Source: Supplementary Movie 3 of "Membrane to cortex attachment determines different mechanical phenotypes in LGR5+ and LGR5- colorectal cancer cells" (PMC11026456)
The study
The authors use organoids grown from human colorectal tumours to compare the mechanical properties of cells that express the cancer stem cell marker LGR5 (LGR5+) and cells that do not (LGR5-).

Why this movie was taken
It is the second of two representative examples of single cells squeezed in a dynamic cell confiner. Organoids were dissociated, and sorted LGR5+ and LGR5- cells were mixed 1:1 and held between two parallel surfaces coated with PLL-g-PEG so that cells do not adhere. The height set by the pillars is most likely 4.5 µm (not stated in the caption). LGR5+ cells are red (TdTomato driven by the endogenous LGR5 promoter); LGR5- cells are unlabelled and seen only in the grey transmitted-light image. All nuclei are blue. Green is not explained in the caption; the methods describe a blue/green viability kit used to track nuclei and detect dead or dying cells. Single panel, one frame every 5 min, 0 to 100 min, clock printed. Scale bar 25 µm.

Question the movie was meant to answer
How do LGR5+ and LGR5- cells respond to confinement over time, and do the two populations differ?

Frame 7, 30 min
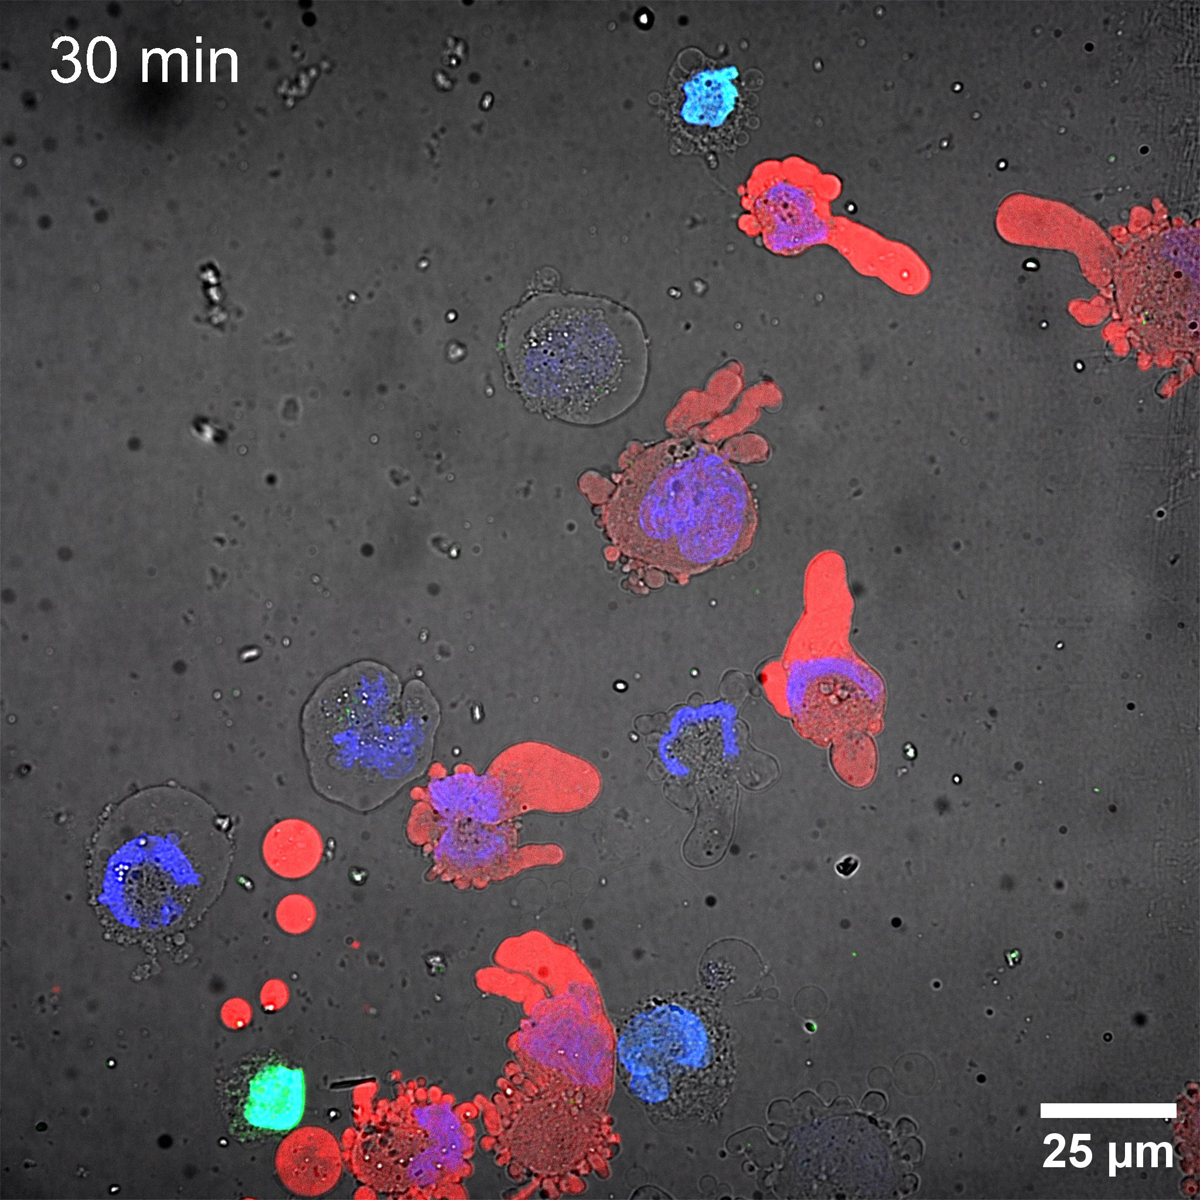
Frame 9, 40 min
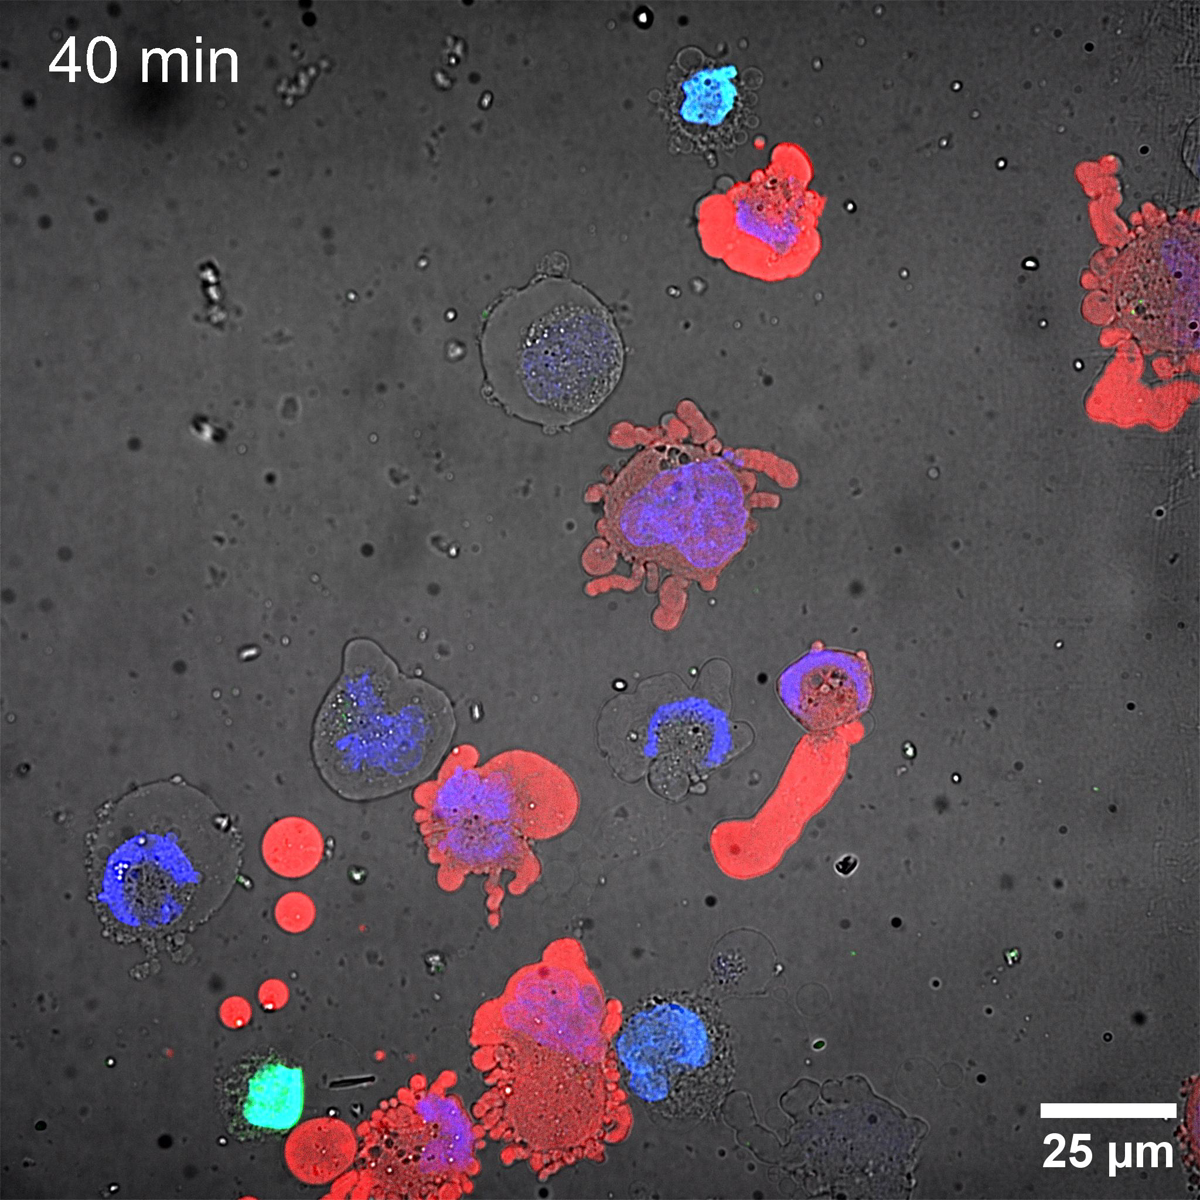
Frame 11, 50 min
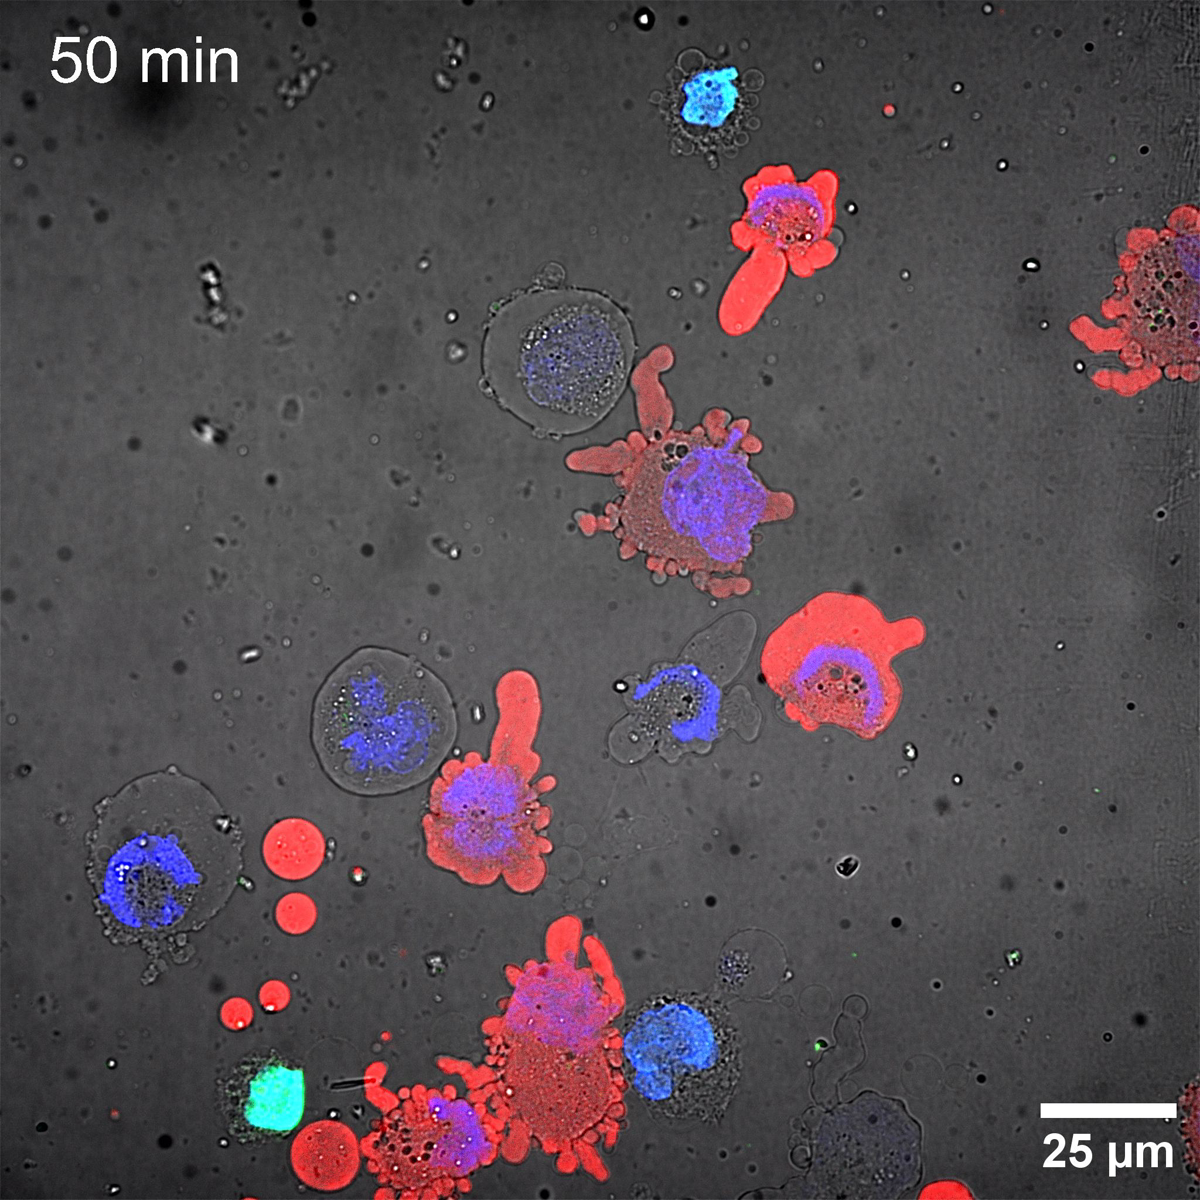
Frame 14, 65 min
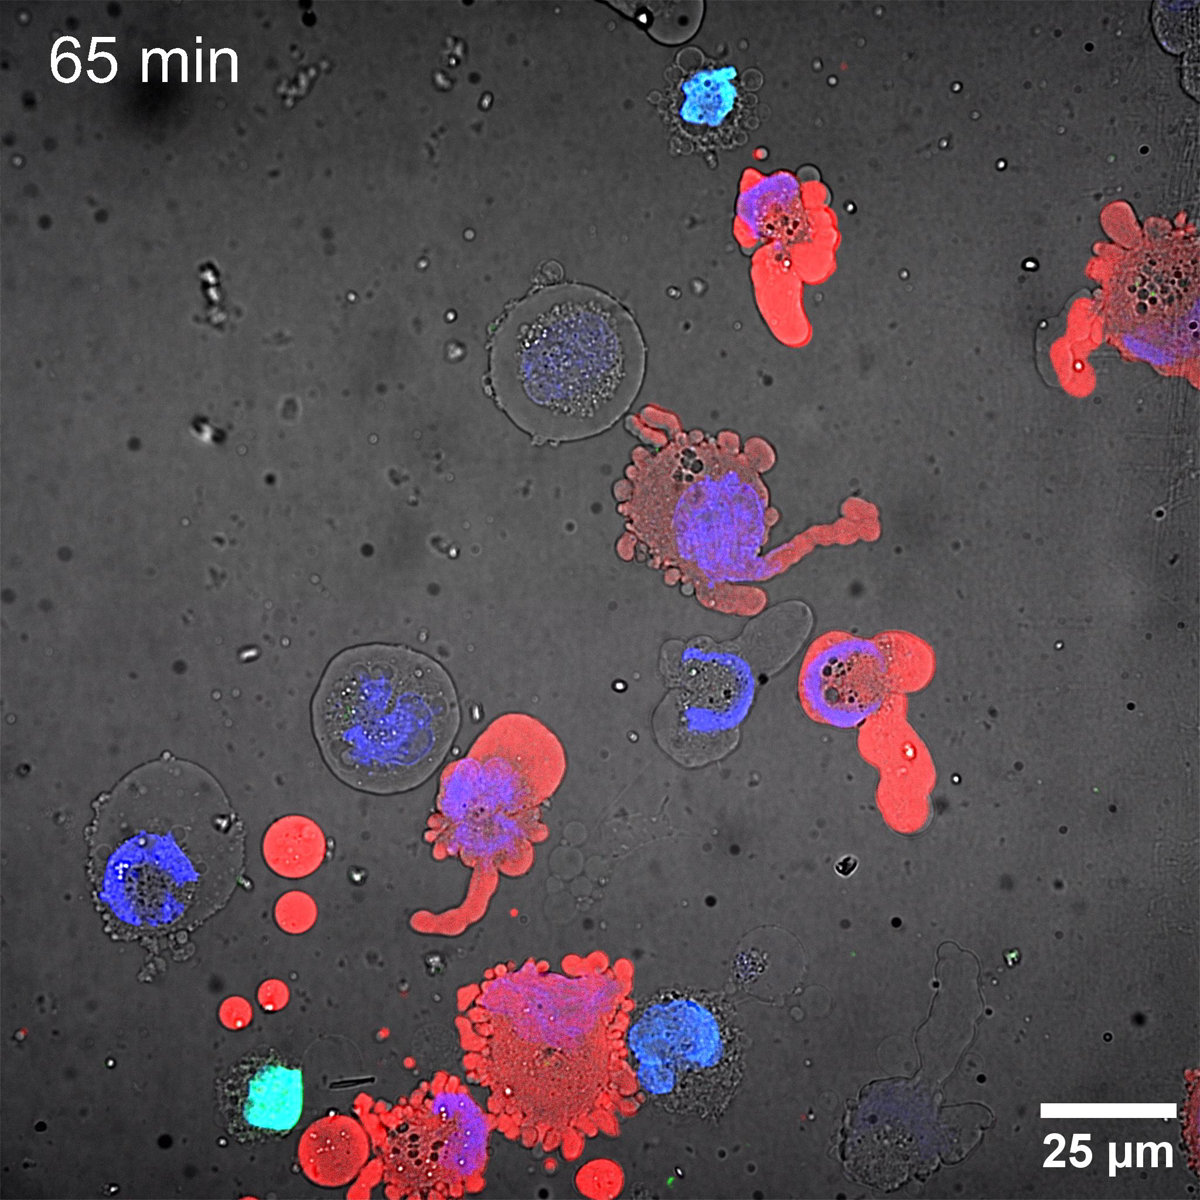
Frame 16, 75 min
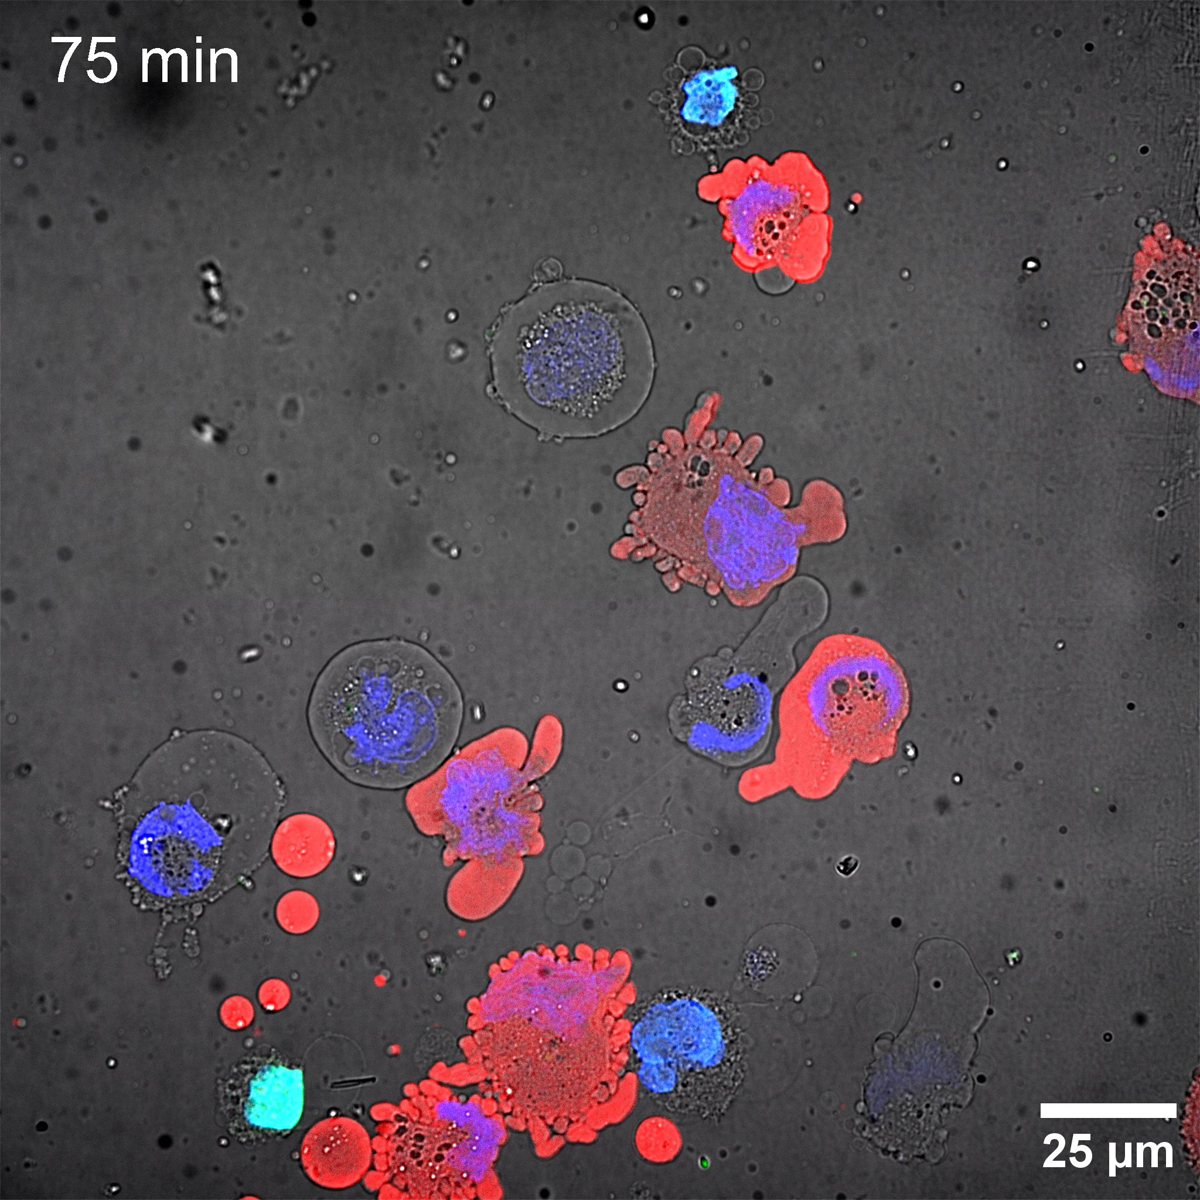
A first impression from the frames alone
The nucleus repeatedly herniates at one pole and recovers within a frame. Seen: small nuclear-stained projections appear at the bases of protrusions on the same side at 25, 40 and 50 min. A spot appears there at 85 min, a knob on a thread at 90 min, a blunt corner at 95 min, and a point or spot at 100 min. A separate long taper points into a different arm at 65 min and is gone by 75 min. Inference: a local weak patch in the lamina, or a fixed cortical outlet above it, makes one pole fail repeatedly while the tethered chromatin recoils. Fast, repeated, reversible herniation driven by a cell's own bleb outflow, with no migration through a pore, is not explained by the background.

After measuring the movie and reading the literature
A small nuclear knob stretches and returns
In one squeezed, blebbing colorectal tumour cell, a small DNA-dense knob on one side of the nucleus is drawn out by 3 to 8 micrometres four times in 100 minutes and each time is short again in the next frame, five minutes later.

What failed first. The idea that bleb outflow pulls the nucleus out could be tested only weakly, and the test did not support it: knob length was unrelated to bleb length in the same direction (rho 0.04, p 0.86, 20 frames). At 5 min spacing, order of events cannot be tested. No lamin or envelope marker exists, so a weak lamina patch is untested too. The knob was not seen again in 2 testable movies.

What is seen. In one LGR5+ cell, a compact DNA-stained knob at the upper pole, near the vacuole cluster, is stretched four times: 4.8 µm at 25 min, 3.1 at 40, 4.6 at 50, and 4.5 to 8.3 µm at 85-90 min, when it hangs on a thread. In 4 of 4 cases the attached knob is under 2 µm one frame later, or 3 of 4 if a faint speck at 95 min is counted as part of it. Dead-stain signal and duplicated frames are excluded.

The first reader's account needs changing in two ways. The knob is present from 5 min. It exceeds 1 µm in 16 of 20 frames, and that rim holds the brightest edge spot in 19 of 21. One lasting knob that lengthens and shortens is therefore simpler than repeated failure and full recovery, though in four frames it is under 1 µm and could have vanished. Nor is the pole exclusive: 14 of 36 projections lie elsewhere, including a taper into a right-hand arm at 65 min.

A micronucleus or a fold crossing the focal plane is less likely because a stalk is visible at 25, 50 and 90 min. Loose specks at 80-100 min may be micronuclei. By eye the 90 min knob lies in the bleb fringe, but masks disagree on this. A round LGR5- cell of this movie kept a static knob without large blebs, and an LGR5- crescent nucleus had a knobbed tip, so I tie nothing to LGR5.

The source paper scores blebs, death and speed. I found no nuclear herniation in its searched text, Figs 2 and 5, Supplementary Fig. 1 or searched supplements. Later supplementary figures were not viewed.

Utani and colleagues already showed stalked, lamin B1-negative chromatin buds entering blebs without a pore; confined nuclei form blebs that may resolve; nuclear blebs are lasting sites of rupture. What remains is repeated stretch and return of one dense bud under flat confinement, in one cell. Imaging every few seconds with lamin and envelope markers would decide.

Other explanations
1. First reader's reading: the pole heals completely and fails anew each time. For: under 1 µm at 10, 20, 55, 65 min. Against: bright spot still at that rim in those four frames. About 17%. A weak lamina patch as cause is compatible with this and with the main reading; untested.
2. Micronucleus or stained debris carried past. For: knob separate at threshold at 85 min; loose specks at 80, 95, 100 min. Against: stalk at 25, 50, 90 min. About 10% for the knob; quite possible for the specks.
3. Fold or lobe passing through the focal plane. For: one plane, folded nucleus, blurred lobe at 0 min. Against: narrow neck and 8 µm thread. About 9%.
4. Early death. Against: no green signal, blebbing to the end. About 4%.
Noise, duplicate frames, colour crosstalk: negligible.

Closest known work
PMC3206950 (Utani 2011, opened), nearest. COLO 320DM and HeLa cells: chromatin buds on thin stalks enter large cytoplasmic blebs, bud and bleb appearing together in 3-5 min time lapse, buds lacking lamin B1. The authors propose that bleb dynamics pull chromatin out. Same: bud, stalk, blebbing, no pore. Differs: serum or camptothecin trigger, no plates, ends in micronuclei; I read no repeated stretch and return of one bud in the passages opened.
PMC12933115 (Baird 2026, opened): plate confinement to 3 µm gives nuclear blebs, some bursting with chromatin, others resolving; 5 µm had no effect. Other cells and reporters.
PMC13761373 (Zheng 2026, opened): nuclear blebs last hours and rupture repeatedly at the same bleb; adherent cells, no stretch on a stalk.
PMC11883270 (abstract): nuclear blebs have about half the DNA density; this knob is brighter than the nucleus.
Left as possibly new: repeated stretch and return of one dense bud under flat confinement, seen in one cell.

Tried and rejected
Bleb drive: no relation between knob length and bleb length at its angle. Bleb outflow before each extension cannot be tested at 5 min spacing. Tip-in-bleb position depends on the mask (checks disagree). Nuclear rotation by texture matching was weak, mostly 0.25-0.75. Automatic counting over all nuclei failed because crescent and ragged nuclei flood it (162 of 224 nucleus-frames in the main movie, 145 of 270 in Movie 2, 62 of 81 in Movie 11), so no LGR5+ versus LGR5- rate is given. A check distances used a wrong scale bar. The main-movie and some Movie 2 tracks in a check missed their cells; a check redid the main-movie ones. My first draft placed a static knob in a dying-looking Movie 11 nucleus; it belongs to a round LGR5- cell of the main movie.

